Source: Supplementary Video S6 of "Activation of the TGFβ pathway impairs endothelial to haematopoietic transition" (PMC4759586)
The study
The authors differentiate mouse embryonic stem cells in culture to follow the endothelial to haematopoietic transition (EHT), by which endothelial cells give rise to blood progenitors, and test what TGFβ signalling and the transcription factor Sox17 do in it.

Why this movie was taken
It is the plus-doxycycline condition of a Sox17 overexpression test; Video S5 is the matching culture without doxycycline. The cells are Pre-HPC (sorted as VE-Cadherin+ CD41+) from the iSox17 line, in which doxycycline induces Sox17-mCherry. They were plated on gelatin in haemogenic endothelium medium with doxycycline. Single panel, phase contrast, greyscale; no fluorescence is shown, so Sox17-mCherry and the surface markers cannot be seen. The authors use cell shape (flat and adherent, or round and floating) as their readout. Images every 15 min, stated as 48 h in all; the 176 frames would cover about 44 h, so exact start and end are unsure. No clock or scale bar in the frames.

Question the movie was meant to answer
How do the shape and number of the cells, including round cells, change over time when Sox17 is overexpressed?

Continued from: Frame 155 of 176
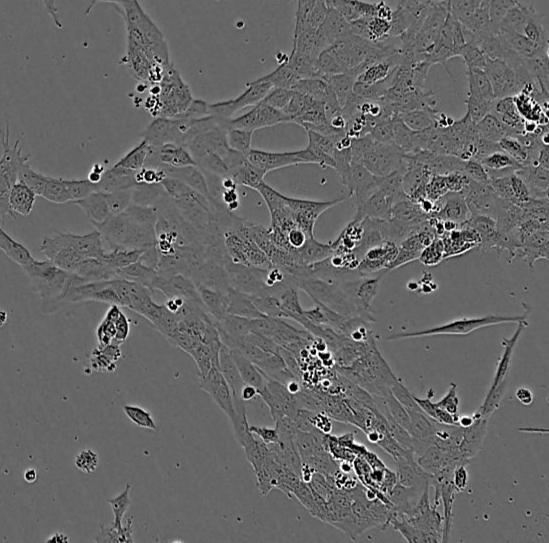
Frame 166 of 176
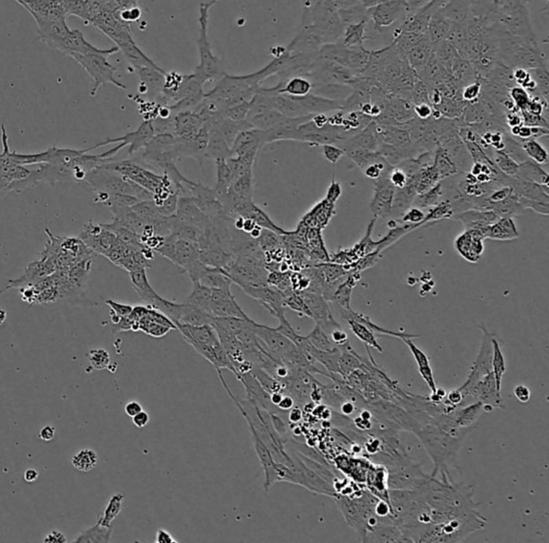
Tension now opens the Pre-HPC layer faster than spreading can refill it, yet most cells stay adherent. Over 2.75 h the cord between the two upper-centre spaces gives way and they become one large gap; a thick cell bridges it by about 1.5 h, then loses its upper hold. The lower sheet's outer margin draws back, leaving thin, stretched strands, probably where adhesions resist actomyosin pull.

Contacts also re-form. The isolated clump elongates and joins the sheet margin by the end, so its detachment was reversible too. The lone spindle anchors to the lower sheet within about 30 min and meets a second spindle.

Division clearly adds round cells: the compact spindle left alone when the lower-left strand broke up rounds by 1.5 h and becomes two touching cells within 15 min, still round an hour later. Bright round bodies rise from about 18 to 29, not only where a knobbly cluster loosens on the lower sheet but also as smooth single cells on the upper-right layer. Dying material is likely in the first place; some of the smooth cells could be blood-like.

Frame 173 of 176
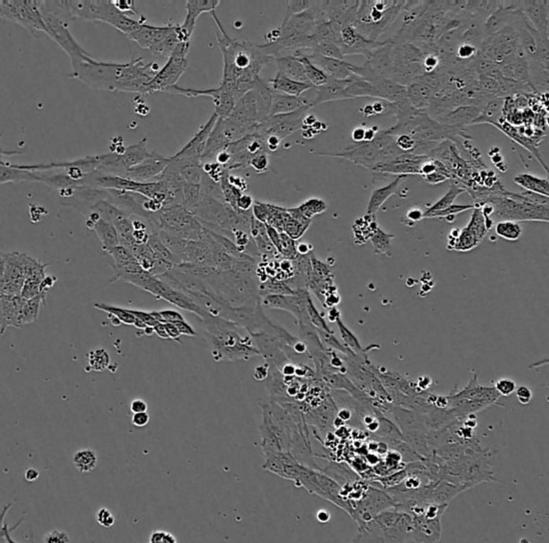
Retraction outpaces spreading over these 1.75 h, and Pre-HPC contacts that looked secure give way. The spindle anchored to the lower sheet loses that hold within 15 min and shortens on a thin tether. By 30 min only bulging cells remain at the sheet edge, with spindles there afterwards, so stored actomyosin tension probably recoiled it toward its stronger contact. The strands linking the central and right-hand sheets part by about 1 h, isolating a tapered cell with knobbly, probably dying material. The left-hand clump seems separated from the sheet again, so its rejoining was less durable than I implied.

A modest set of blood-like candidates is now present. A thick cell in the upper sheet becomes two-lobed at 30 min, then a smooth round cell by 1 h, and stays so over the layer. Several other small, smooth, bright round cells, some drawn out like teardrops, sit on the upper-right layer and around the gap. The recently divided pair also remains round, longer than prompt post-mitotic respreading would predict. None proves EHT, and condensed dying cells could look similar; most cells remain flat, consistent with Sox17 sustaining adhesion.

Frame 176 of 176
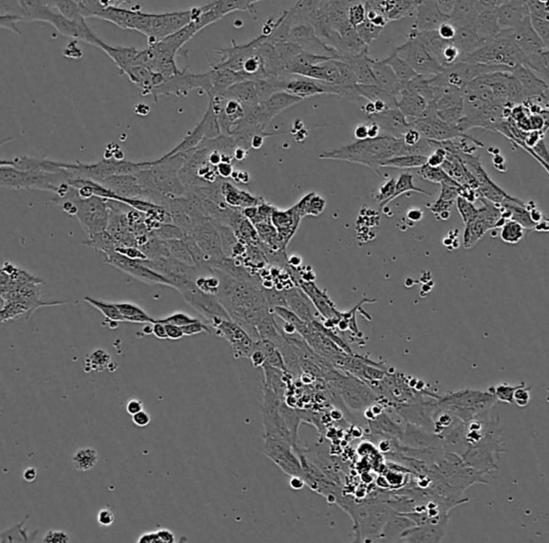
The forced-Sox17 Pre-HPCs end the movie mostly adherent, still trading contacts. A thin strand from the upper-left cord to the upper sheet parts within about 30 min, leaving a spiky edge, probably retraction fibres where gelatin adhesions resist actomyosin recoil; the broader link below holds. The left-hand clump meets the sheet again by the end, so its separation was also temporary. One round cell at the lower sheet's right tip becomes angular within 15 min, spreads, then contracts without leaving. The tapered cell pulls away from its knobbly material, so that cell itself was probably viable.

The rounded cell over the upper sheet stays smooth for another 45 min and shifts, suggesting weak attachment or amoeboid crawling, and the divided pair remains round about 3.5 h after splitting. With the other smooth round cells on the layer, these are possible blood-like cells, not proven EHT. Bright round bodies number about 33, many of them in knobbly, probably dying clusters. The no-doxycycline movie ends with about ten times as many, mostly smooth and spread across the field, and also with broad flat sheets. So forced Sox17 probably acts by holding back rounding and release more than by making cells flat, although doxycycline, cell density and death were not separately controlled.

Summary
Pre-HPCs sit between endothelium and blood. Cell-matrix adhesion and cell-cell junctions (probably VE-Cadherin) favour sheets, while actomyosin tension and loss of adhesion favour rounding and release. Doxycycline forces Sox17, which is not visible here. In other endothelial cells, forced SOX17 lowers RUNX1 and GATA2 transcripts (PMC4519987), and RUNX1 acts through GFI1 and GFI1B to silence endothelial and adhesion genes (PMC4993433), so Sox17 probably biases the balance toward endothelial behaviour.

At the start, sparse spindles and small groups mixed with many round cells, some knobbly and probably dying. From about 5.5 to 18 h, islands and single cells rounded and respread repeatedly, often within 15 to 60 min, so rounding was often reversible. Between 18 and 23 h crawling, contact and division joined islands into broad sheets, which linked into a layer of polygonal cells over about half the field by 28.5 h and two thirds by 34 h. Tension then opened gaps and drew cells into cords and aligned spindles (34 to 43.75 h). Knobbly, probably dying clusters accumulated on the layer, and in the last 5 to 8 h round bodies rose again, some of them smooth single cells.

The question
With Sox17 induced, flat, adherent cells increased greatly, from scattered cells and small groups (frame 1) to islands (frames 44 and 60) and a broad layer (frame 115) that persisted, with gaps, to the end (frame 176). Bright round bodies, counted automatically and so only roughly, numbered 20 to 30 over the first 15 h, fell to about 7 or 8 between 28.5 and 34 h, and rose to about 33 at the end, mainly on the sheets and partly as fragments. Round cells often respread, and sustained floating release was not shown.

The matching culture without doxycycline (Video S5) starts with a similar number, about 20, but holds about 42 by 18 h, 156 by 28.5 h and over 300 at the end, mostly smooth and spread over the field. Flat sheets form there too, so the clear difference is the near loss of round cells, not the presence of flat ones. This fits forced Sox17 blocking EHT at or before rounding and release. It is one field per condition, cells crossed the field's edges, and an effect of doxycycline itself, slower growth or more death is not excluded. Shape alone cannot establish cell identity.

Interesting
1. Rounding was often reversible. Two cells left islands, one by crawling and one as a small spindle, rounded alone for about 4.5 and 3.5 h, then flattened again by about 25 and 23.5 h. Cells may test release before committing, or round for other reasons. I am confident of the reversals but unsure of their cause. Track single cells with live VE-Cadherin, CD41 and a Runx1 or Gfi1 reporter.

2. Late gaps and cords suggest that collective tension reshapes the layer, perhaps as endothelial-like network formation. The remodelling is clear; its mechanism and identity are guesses. Inhibit ROCK or myosin II, block VE-Cadherin, and compare cultures with and without doxycycline.

3. Knobbly clusters and a late wave of round bodies gathered on the sheets. Cells that fail to adopt a stable fate may die and be extruded, or Sox17 overexpression may be toxic; some smooth bodies could be living blood-like cells that escape the block, perhaps with low Sox17. Accumulation is fairly certain, death only probable. Add live annexin V and caspase-3/7 dyes with a CD45 stain, and compare Sox17-mCherry levels.

